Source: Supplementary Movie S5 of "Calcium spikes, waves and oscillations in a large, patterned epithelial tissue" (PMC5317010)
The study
The authors use a genetically encoded calcium sensor to film calcium in Drosophila epithelial tissues, mainly wing imaginal discs, both dissected and kept in culture and inside the living larva, and ask what kinds of calcium signals occur there.

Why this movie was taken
Most of the films are of dissected discs in culture medium; this one looks at tissues in place inside an intact animal. A whole third-instar larva expressing GCaMP5G ubiquitously (GAL4/UAS, under an actin or tubulin promoter; which one is not stated) was mounted alive and imaged by two-photon microscopy (900 nm, 25x water objective). No drug or wound is mentioned. Single greyscale panel: brighter means more GCaMP5G signal, i.e. higher cytosolic calcium, though resting brightness may also differ between tissues. The matching figure names epidermis, fat body, trachea and a wing imaginal disc in the field; the two frames seen carry no outlines or labels marking them. One frame every 10 s; printed clock in mm:ss, 00:00 to 15:10. No scale bar in the frames seen.

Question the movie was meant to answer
Does calcium change over time in the tissues of a living larva, and if so, where and in what pattern?

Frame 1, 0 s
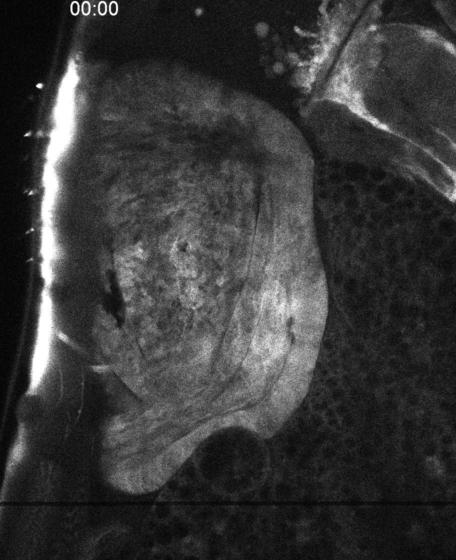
The wing imaginal disc, a folded epithelial sac that will form the adult wing and part of the thorax, lies in place inside the living larva, bathed in hemolymph. The large, moderately bright body is most likely this disc, its fine curved dark lines marking folds where the epithelium doubles back. The intense strip along the body wall is probably epidermis with raised calcium, since it ends abruptly while the dim cuticle line outside it continues. The dim tissue beside and below the disc looks like fat body, since its many dark round holes fit lipid droplets that exclude the sensor. The dark, thin-rimmed circle tucked under the disc sits within this droplet-filled tissue and is probably part of a fat-body lobe. A straight structure above the disc, with a dark line along its middle, is probably a trachea with an air-filled lumen.

In such epithelia, cells keep cytosolic calcium low by pumping it into the endoplasmic reticulum and out of the cell. IP3 can release the store, and gap junctions can pass the signal to neighbours, so a rise may stay in one cell or spread as a wave. GCaMP5G reports these rises, here with hemolymph and neighbouring organs intact.

At this moment only the epidermis looks clearly active, and no tissue shows an obvious wavefront. The disc is uneven, brighter near its folds, and the fat body is mostly dim with one faint brighter patch. Sensor level, cell packing and depth could explain these differences, so this frame gives only a baseline.

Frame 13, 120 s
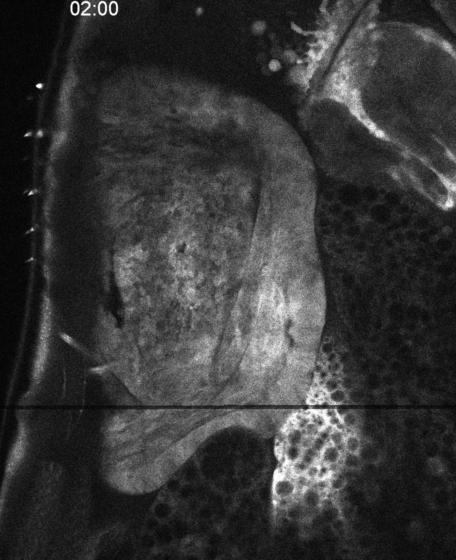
Calcium rises briefly in several tissues of this intact larva, but not visibly in the disc. The epidermis returns to low signal by 30 s, its lower stretch before its upper one, so its brightness was a calcium transient that cleared in sequence, as it would behind an upward-moving wave.

The fat body then fires in patches. A tiny spot below the round profile at 30 s is followed by a lit cell edge there at 40 s, by the inner part of that lobe at 50 s and by the profile's rim and interior at 60 s, so one lobe passes calcium across itself within about 30 s. Tissue enters from the far side at 80 s and fires broadly at 90 s, two sharp-edged patches closer to the disc flare at 100 s, and by 120 s they are dim while tissue at the lower disc margin is bright. The sensor-filled cytoplasm outlines the lipid droplets, including those of the round profile. Straight borders suggest that cells fire as units, probably by IP3-driven store release, and the shift toward the disc fits relay from cell to cell, though separate firing is possible.

A small round cell, perhaps a hemocyte, peaks at 100 s.

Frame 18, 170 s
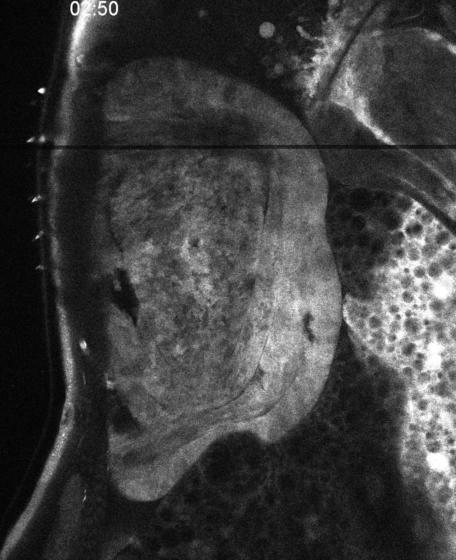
The fat body carries calcium from neighbour to neighbour, and a second wave is now crossing it. The patch beside the disc goes dim by 130 s as signal appears along the edges of the round profile below. That lobe is full by 140 s and by 150 s keeps signal only in its outer lower part, so it clears in sequence. This orderly relay fits spread through coupled cells. In other larvae, local fat-body waves need the gap-junction protein Inx2, while body-long waves follow the hormone AKH carried in hemolymph and do not (PMC11696257), so either could act here.

A new rise enters from the far side at 160 s and reaches the disc margin by 170 s, about 80 s after the earlier entry there. Each patch stays high for only 10 to 20 s, which fits store release followed by rapid pumping. Sharp unlit borders suggest cells that have not yet fired or cannot fire.

The uppermost epidermis also brightens from 160 s, a second transient. The disc shows no clear calcium rise despite its firing neighbours; its altered folds follow a body movement, starting at 130 s, that pushed the lower body wall inward.

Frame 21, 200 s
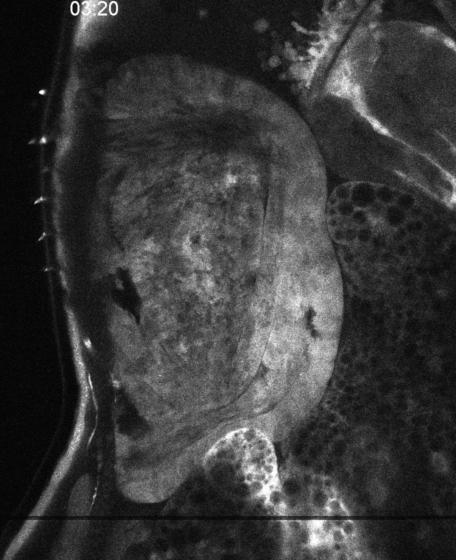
The fat body completes its second wave, which runs through the lobe and then into tissue below the disc. Cells unlit at 170 s, including the upper lobe against the disc, fire by 180 s, so they had simply not fired yet. By 190 s the far-side cells are already fading while those at the lower disc margin stay bright. By 200 s this whole region is near rest, the tissue below the disc's tip is lit, and the round lobe lights from its inner and disc-facing sides, its outer lower part still dark. A tiny spot near that lobe's inner boundary was already lit at 180 s, much as one was before the lobe's first firing, so a small local site there may be excitable on its own.

The first wave reached the round lobe after the same tissue, so a repeated route supports relay through coupled cells, probably using IP3. A hormone pulse in the hemolymph reaching cells in turn remains possible. Cells that fire first recover first, as expected if each pumps its own calcium back down.

The disc still shows no tissue-wide wave, but tiny bright spots appear in its inner epithelium from 180 s, and a small cluster is lit at 200 s. These are probably brief calcium spikes in a few cells, the first candidate disc activity, and show no clear link to the fat-body wave.

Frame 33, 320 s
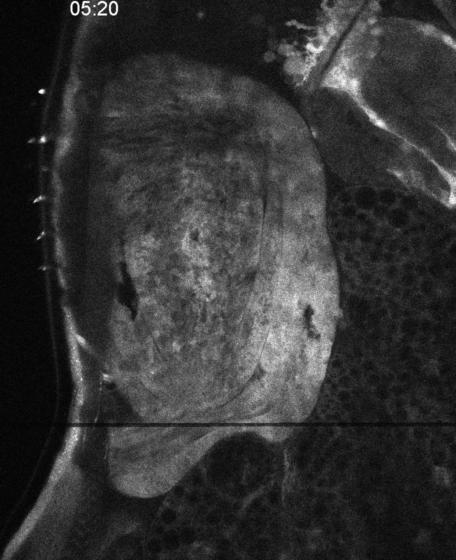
The disc now produces its own calcium signal, confined to a few neighbouring cells. The cluster in its inner epithelium that was starting at 200 s flares by 220 s, dims at 240 s, flares again more compactly at 260 to 270 s and is gone by 300 s. Brief spikes recurring in a small group fit repeated store release that fails to spread, perhaps because too little IP3 crosses to neighbours. A second patch at the disc's outer lower margin lights at 240 s, stays raised to about 280 s and then fades. Adjacent fat body is at rest, so these signals look local. The recent body movement is a possible trigger: in other larvae, a blow to the disc first gives a local rise that does not spread (PMC4980486).

The lowest stretch of epidermis fires at 210 s and rests by 250 s, while the middle stretch stays at baseline. It is therefore not visibly continuous with the transient at the top, and probably arose separately; larval epidermal cells also respond to stretch with calcium (PMC12068870).

The fat body finishes its second wave below the disc by 240 s. A third rise appears beneath the round lobe at 280 s, climbs its inner side at 290 s and reaches the profile against the disc at 300 s, with no visible firing beside the disc. Waves therefore need not follow one fixed route. A presumed hemocyte flares at 220 to 230 s. By 320 s all these tissues are near rest.

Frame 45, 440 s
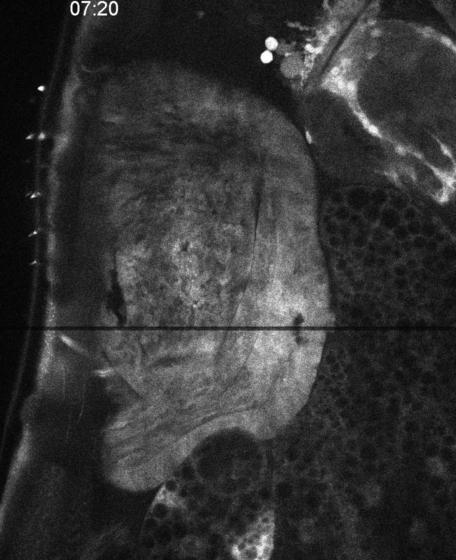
The fat body sends two more calcium waves past the disc. Cells at the disc's lower tip fire at 350 s, the inner part of the round lobe follows at 360 s as the tip begins to dim, and the lobe's outer lower part is the last lit at 380 s, a relay from tip to lobe. A fresh signal then appears in the lower far side by 390 s, broadens by 400 s and reaches the disc margin by 410 s. The round lobe's inner edge and the tissue below the tip also light at 410 s, while the tip cells between stay dark until 420 s, so these probably have their own start or a link out of plane. At 420 s the cells behind the front are already dimmer, as expected if each pumps calcium away after firing, and by 440 s only patches of the lower lobe stay lit. The lobe refires within about 60 s, so recovery is fast.

Two small round cells, probably hemocytes, were dim at 320 s; one flares by 420 s and both are bright from 430 s, apparently independently of the fat body. Another, against the disc's outer margin, flashes at 330 and 370 s.

The upper end of the presumed trachea flashes at 430 s and is dark again at 440 s, too briefly to spread. The body wall swings back to its earlier position at 350 s. The disc shows no clear new flare, even where it touches firing fat body, so the two tissues appear uncoupled.

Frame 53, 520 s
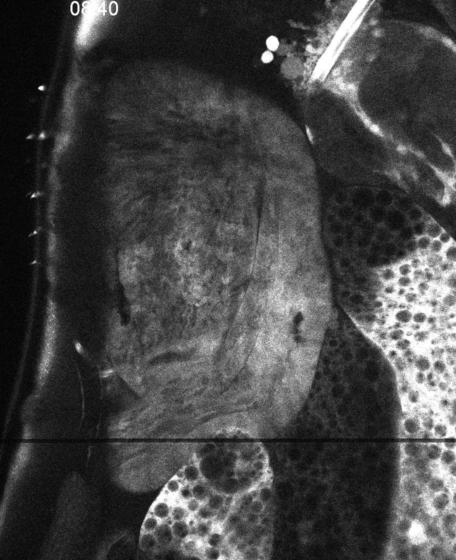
The epidermis now carries a wave upward. Most of its middle stretch is already lit at 450 s; the upper edge then climbs until, by 520 s, only the top stays high and the cells behind have recovered. Its lower edge stays at one sharp border in the body wall and the stretch below never lights, so the signal probably does not cross between these two groups of cells.

A long, straight structure with a dark lumen above the disc, probably a trachea, lights from its upper end at 470 s and progressively downward by 520 s. Its lumen stays dark and neighbouring tissue keeps its place and brightness, so this is most likely calcium spreading from cell to cell along the tracheal wall rather than a change of focus. The 430 s flash at the same end died out; this one propagates.

The fat body rests by 480 s, then fires from a different place. The round lobe's inner edge lights at 500 s, close to where it first fired at 40 s, and most of the lobe follows by 510 s, while only a small patch of far-side tissue is lit. By 520 s signal fills the tissue below that lobe and a broad, sharp-edged far-side region, with a dark wedge beside the disc. This suggests several initiation sites.

The presumed hemocytes stay bright. One tiny spot flashes in the disc's inner epithelium at 470 s, but there is no wave.

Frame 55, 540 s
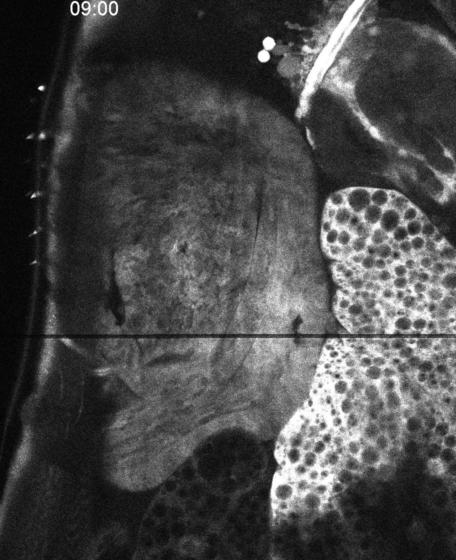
The fat body relays its current wave into the cells that were dark at 520 s. From the lit far-side tissue, calcium enters the upper wedge against the disc and begins filling the upper lobe by 530 s. By 540 s the whole upper lobe is lit, and the front has run down the disc margin to the round lobe's edge. Behind it, the lower far-side cells are already near rest, so each cell again clears its calcium within tens of seconds.

The round lobe fired first and darkened, yet the wedge touching it lit only when the front arrived from above. Contact between lobes therefore did not pass the signal this time. The tip and lobe fired in succession around 350 to 360 s, so a link may exist that works only at times or lies out of plane.

The upper epidermis completes its wave and rests by 540 s. The presumed trachea carries its front to its lower end by 540 s while its upper part stays high, about 70 s after it lit. Its wall cells thus hold calcium raised far longer than fat-body cells, either through sustained entry or slow clearance. The disc stays quiet beside firing fat body.

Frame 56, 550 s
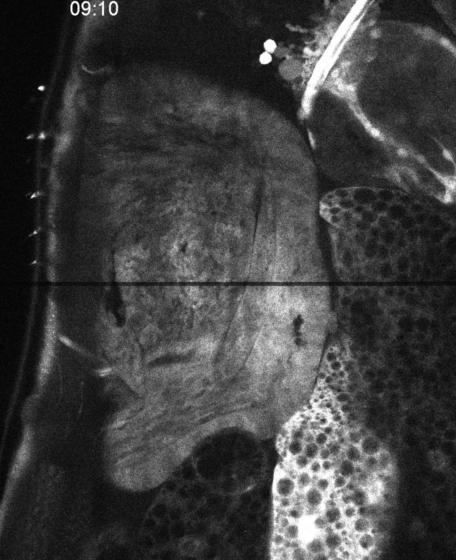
The fat body's wave leaves the upper lobe and moves down the strip of tissue below the disc margin. Nearly every cell of the upper lobe was lit at 540 s and is close to rest by 550 s. Its lipid droplets are still faintly visible in the dim cytoplasm, so this is calcium clearance rather than loss of focus, and here much of the fall takes under 10 s. Only the lobe's tip against the disc stays raised, as expected if it fired last.

Below, cells that were dark at 540 s are now lit to the edge of the field, so the front is still advancing. It stops sharply at far-side cells that fired around 520 s, which are probably refractory while their stores and IP3 receptors recover. The adjoining round lobe also stays dark, but it fired about 40 s ago, so refractoriness alone could explain that.

The disc shows no wave, and the presumed hemocytes remain bright.

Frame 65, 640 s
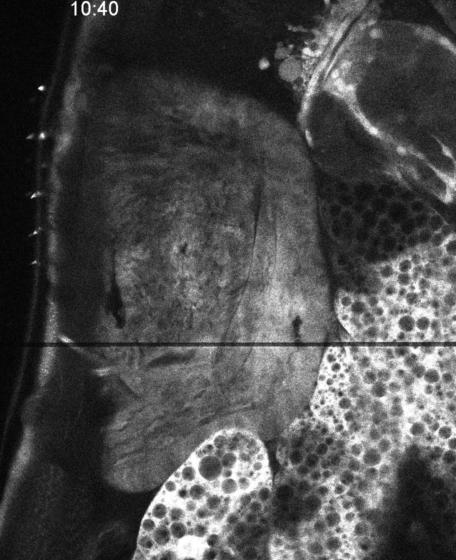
The fat body passes its wave on into the round lobe, then fires again from new places. As the strip below the disc recovers at 560 s, the lobe lights on the side touching it, and by 580 s calcium has moved into its outer lower part. The two are therefore probably linked, and the lobe was just refractory earlier.

After a brief rest, far-side cells fire at 600 to 610 s. A separate patch then ignites at the disc's lower tip at 620 s. By 630 s it has spread up the disc margin, opposite to earlier fronts, and the round lobe's inner part is lit, while another signal enters from the far side. By 640 s the tip is dimming and most surrounding tissue and the round lobe are lit, so at least two fronts have met. The lower far-side cells that fired at 610 s stay dark, as refractory cells would.

The lower epidermis fires at 570 s, extends upward by 580 s to the same body-wall border that the previous wave did not cross, and recovers by 620 s. One presumed hemocyte drops to low signal and the other dims. The presumed trachea recovers from its upper end first, its lower part still raised at 640 s, as expected behind a downward wave. One tiny spot flashes in the disc at 630 s, without a wave.

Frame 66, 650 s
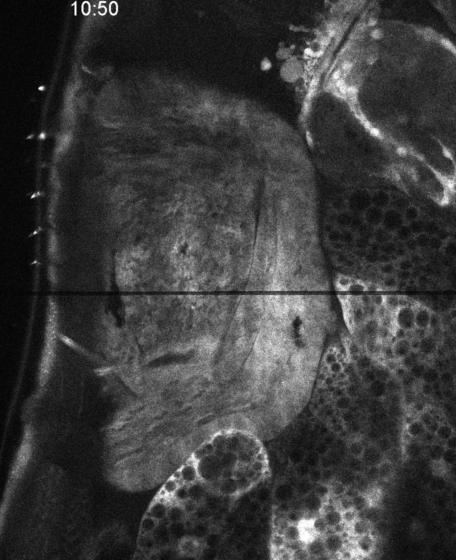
The fat body is clearing calcium across nearly the whole area that was lit at 640 s, while the front moves into the tissue alongside the lower round lobe. Cells at the disc's lower margin and on the far side, intensely bright 10 s ago, are now close to rest, with droplets still sharply outlined. The fall is therefore real clearance, probably by pumping back into the endoplasmic reticulum and out across the plasma membrane. Tissue below them that was only partly raised is now the brightest, so the front is still moving away from the disc's tip. Its intense spot is probably a droplet-free nucleus or cytoplasm holding more sensor.

Recovery is uneven: the wedge against the disc stays moderately raised, and the round lobe keeps signal mainly along its rim. Later firing, or continued calcium entry at the surface, could explain this.

The upper lobe remains dark beside cells that were fully lit at 640 s, about 110 s after it last fired, so the wave has stopped at that border. Weak coupling could block it, or a refractory period longer than that of cells elsewhere, which refire within 40 to 90 s. The disc shows no wave.

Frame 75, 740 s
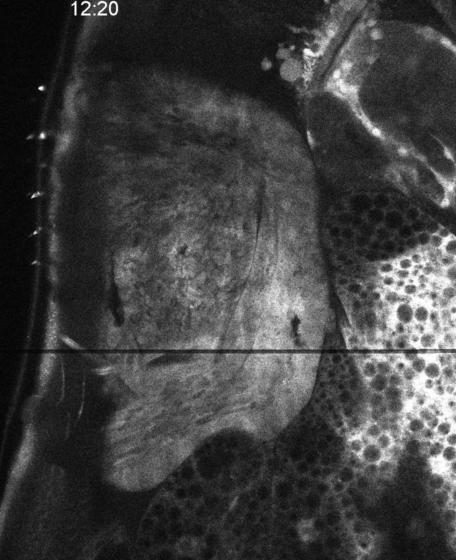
The fat body clears its previous wave completely, stays quiet, then fires along two routes. All of it is near rest by 660 s and still dark at 680 s. The rim signal left in the round lobe was therefore just late clearance, not the sustained entry I suggested.

Firing restarts at 700 s in one sharp-edged part of that lobe. The rest of the lobe follows by 710 s, and cells at the disc's lower tip fire by 720 s as the lobe darkens, as expected for relay through coupled cells. Separately, calcium enters the lower far-side tissue at 710 s and climbs until, by 740 s, most of the far side is lit while its lowest cells recover. Dark tissue separated the two signals at 720 s, so they probably have different sources.

The upper lobe is dark beside fully lit cells, about 200 s after it last fired, so refractoriness is unlikely. The cells at its border lit only within the last 10 s, so the front may simply not have reached it yet.

The presumed trachea is back at rest by 690 s, its lower end last. One tiny spot in the disc's inner epithelium flashes at 720 s, but there is no wave. A presumed hemocyte brightens briefly around 670 s, then dims.

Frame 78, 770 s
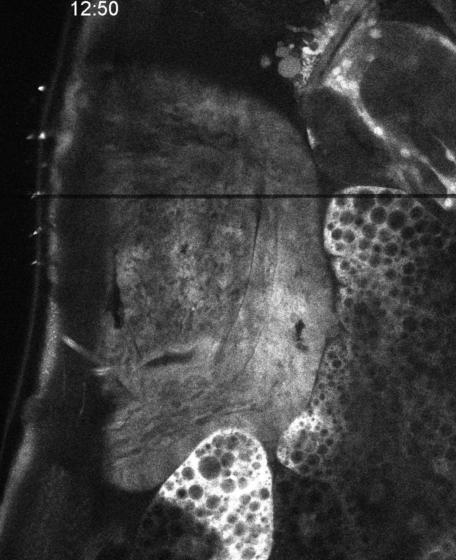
The fat body carries its far-side wave up into the upper lobe and down along the disc margin. Calcium invades the upper lobe by 750 s, leaving only its side against the disc dark, and fills it by 760 s. The dark border at 740 s was therefore just the front arriving. What blocked the earlier wave there remains open.

The small-droplet cells beside the lower disc fire by 750 s and those at its lower tip by 770 s, as expected for relay through coupled cells. Recovery follows the same order: lower far-side cells fade first, and by 770 s the upper lobe keeps signal mainly against the disc, where it fired last.

The round lobe, dark at 760 s, is mostly lit at 770 s, about 60 s after its last firing. Its sharp unlit border suggests cells not yet recruited. Because it and the tip cells lit within one frame interval, relay and separate initiation both remain possible. The disc still shows no wave.

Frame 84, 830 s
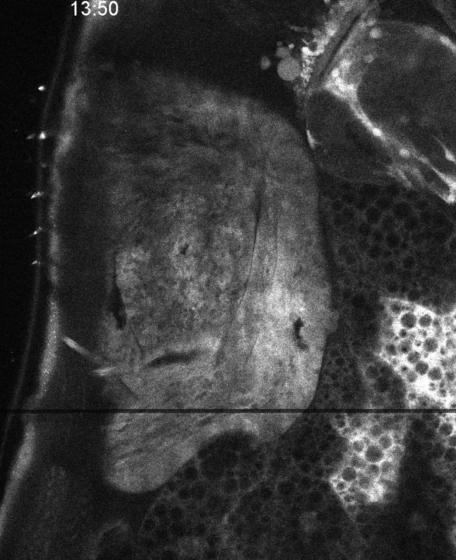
The fat body finishes its previous wave below the disc, then sends two new fronts back up its far side. By 780 s the upper lobe has cleared and the part of the round lobe that was dark at 770 s is lit, so those cells were simply waiting to be recruited. Most of that lobe drops to near rest within the next 10 s, keeping signal only where it fired last.

The tip cells pass calcium downward until, by 800 s, only the field's lower edge is lit. Signal then shifts along that edge toward the far side and climbs by 820 to 830 s. This looks like one wave turning back through coupled cells, though a separate source outside the field is possible.

Meanwhile a far-side wedge fires at 790 to 800 s, followed by the tissue above, intensely lit by 830 s. The wedge stays dark between the two fronts, probably refractory about 30 s after firing. The disc shows no wave.

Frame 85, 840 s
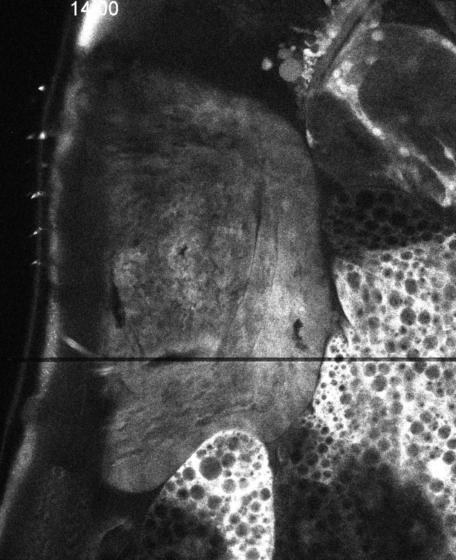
The fat body's two far-side fronts merge and sweep to the disc margin within 10 s. The wedge that stayed dark between them at 830 s is now lit, about 40 s after it last fired. This supports temporary refractoriness, with the cells becoming excitable again as stores and IP3 receptors recover. The small-droplet cells against the disc have also fired. Behind the front, the lower end of the patch lit at 830 s is already near rest, so calcium clearance again follows firing order.

The round lobe lights along its disc-facing and inner sides, about 60 s after its last firing, while its outer lower part stays dark, probably not yet recruited. Dark tissue separates it from the main wave in this plane, so it may have its own source or a link out of focus.

The upper lobe is still unlit behind a sharp border, perhaps awaiting the front. The uppermost epidermis starts a new transient. The disc shows no wave beside intensely firing fat body.

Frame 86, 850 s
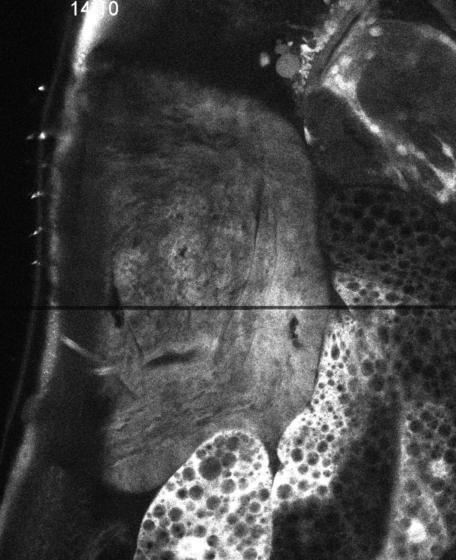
The fat body's merged wave has moved past the far side and now runs down the disc margin. Far-side cells that were intensely lit 10 s ago are almost at rest, while the small-droplet cells against the disc stay high and those at its lower tip, dark at 840 s, are now fully lit. Firing and clearance again follow the same order, as expected for relay through coupled cells.

The round lobe has recruited its outer lower part, so those cells were indeed just waiting. It began firing while the tip cells beside it were still dark, so they did not start it in this plane. A lower far-side patch has also lit, and compact bright spots there and in the round lobe are probably droplet-free nuclei.

The upper lobe is at most faintly raised. The front probably stopped there, although a very brief firing between frames could be missed. The uppermost epidermal transient extends slightly downward, and the disc shows no wave.

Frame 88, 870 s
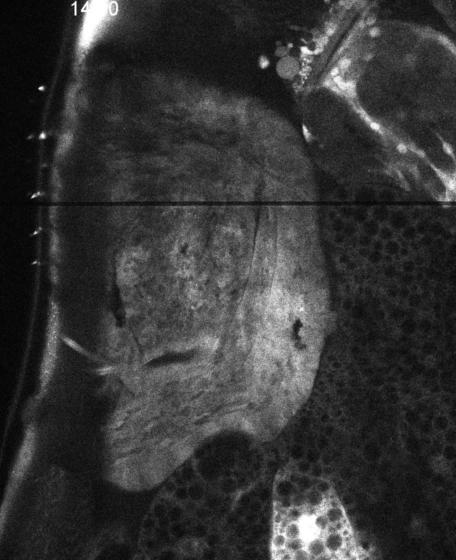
The fat body finishes its wave in a narrow column below the disc's lower tip and clears it almost everywhere else. The small-droplet cells along the disc margin are near rest by 860 s, as cells below the tip, dark at 850 s, fire. By 870 s the upper part of that column is fading while its lower end is intense, so the front has kept moving downward. Far-side cells beside it stay dark; those that fired recently are probably refractory.

The round lobe recovers in the order it fired: its disc-facing and inner sides dim by 860 s, its outer lower part by 870 s. The compact spots in this lobe and the lower far side remain visible longer than the surrounding cytoplasm, then fade too. They are probably nuclei, and since they are brighter than the cytoplasm even at rest, this may reflect more sensor there rather than slower calcium clearance.

The upper lobe never visibly fired, which supports the front having stopped at its border. The uppermost epidermis remains bright, and the disc shows no wave.

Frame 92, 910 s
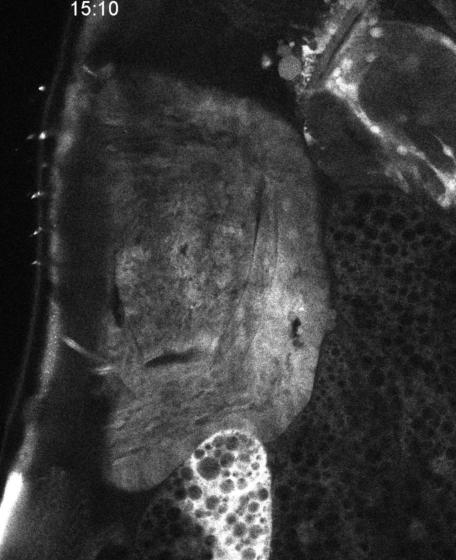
The fat body rests, then fires again in the round lobe. The column below the disc's tip is nearly dark by 880 s, and the whole fat body is quiet at 890 s. At 900 s, with neighbouring cells still at rest, calcium rises in a thin wedge at the lobe's inner edge and in a spot at the field's lower border, the same places that lit at 40 s, so this lobe probably has a recurring start site. By 910 s most of the lobe and the tissue below it are intensely lit, about 60 s after the lobe last fired. The two starts may be separate or linked out of plane. The inner lobe has now fired 13 times, 50 to 90 s apart, so its activity is close to periodic. The column beside it, which fired about 40 s ago, stays dark behind a straight border, so it may be refractory, poorly coupled or simply not yet reached.

The upper epidermis recovers by 890 s. Its lower end lights from 900 s, climbing from the field's edge while the middle stays dark, probably a separate transient.

The disc ends without a tissue-wide wave. In this larva, repeated waves belong to the fat body, the epidermis and presumed trachea have rarer transients, and the disc showed only brief local flares.

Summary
Cells keep resting cytosolic calcium low by pumping it into the endoplasmic reticulum and out of the cell. A stimulus can release the store, probably through IP3, and neighbours can be recruited through gap junctions or by a shared hormone. In this larva the fat body did this repeatedly. Patches fired from 40 s, a second wave crossed from 160 to 240 s, and further waves followed until the end, separated by brief rests (for example 320, 680 and 890 s). Cells usually cleared calcium within 10 to 30 s, roughly in firing order, and some refired after 40 to 80 s. The inner round lobe fired 13 times, 50 to 90 s apart. Fronts entered from the far side, the disc's lower tip or the round lobe, so no single source or route explains them.

The epidermis had its own transients: one already high at 0 s, an upward wave from 450 to 540 s, and others confined to its top (160 and 840 s) or lower stretch (210, 570 and 900 s). The presumed trachea flashed at its upper end at 430 s, then carried a wave downward from 470 to 540 s and recovered by about 690 s. The wing disc showed small flares at about 180 to 300 s and later single-spot flashes (470, 630 and 720 s). Presumed hemocytes brightened independently.

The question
Yes, calcium changes over time in a living larva, and the pattern differs between tissues. The movie answers this clearly for the fat body: it is dark at 320 s, broadly lit at 640 s, lit in two separate far-side patches at 830 s, and lit in the round lobe at 910 s. It also answers clearly for the epidermis, bright at 0 s, low at 320 s and lit again at its lower end at 910 s. The presumed trachea shows one clear wave, with a dark lumen and still neighbours that argue against a focus shift. The answer is partial for the disc: local flares occurred but no wave, in one plane, one animal and 15 minutes. The mechanism was not tested. In other larvae, body-long fat-body waves depend on the hormone AKH and not on gap junctions, whereas local ones need Inx2 (PMC11696257); the scattered starts here look more like the local kind.

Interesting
First, fat-body waves touch the disc without a visible disc response (640 and 840 s). The tissues are probably not coupled by gap junctions, and any signal released by fat body does not trigger disc calcium here. I am fairly confident for this plane. The disc's main flare instead began about 50 s after a body movement, and mechanical stress triggers disc calcium in other larvae (PMC4980486), but one coincidence is weak evidence. Volumetric imaging, optogenetic IP3 release in fat body alone, and controlled pressing would test these.

Second, one fat-body border varies. The upper lobe joined the waves at 180, 540 and 760 s but stayed dark at 640 s and through 870 s. Changing excitability or coupling could explain this; refractoriness alone fits the 640 s failure poorly, because cells elsewhere refired within 40 to 80 s. Confidence is moderate. Faster imaging with IP3-receptor or innexin knockdown could separate these.

Third, epidermal signals respect a fixed border in the body wall: the 450 s wave ended there from above and the 570 s one from below. Cells across it may be poorly coupled. Confidence is moderate, from one plane. Imaging the epidermis face-on with a junction marker would test it.

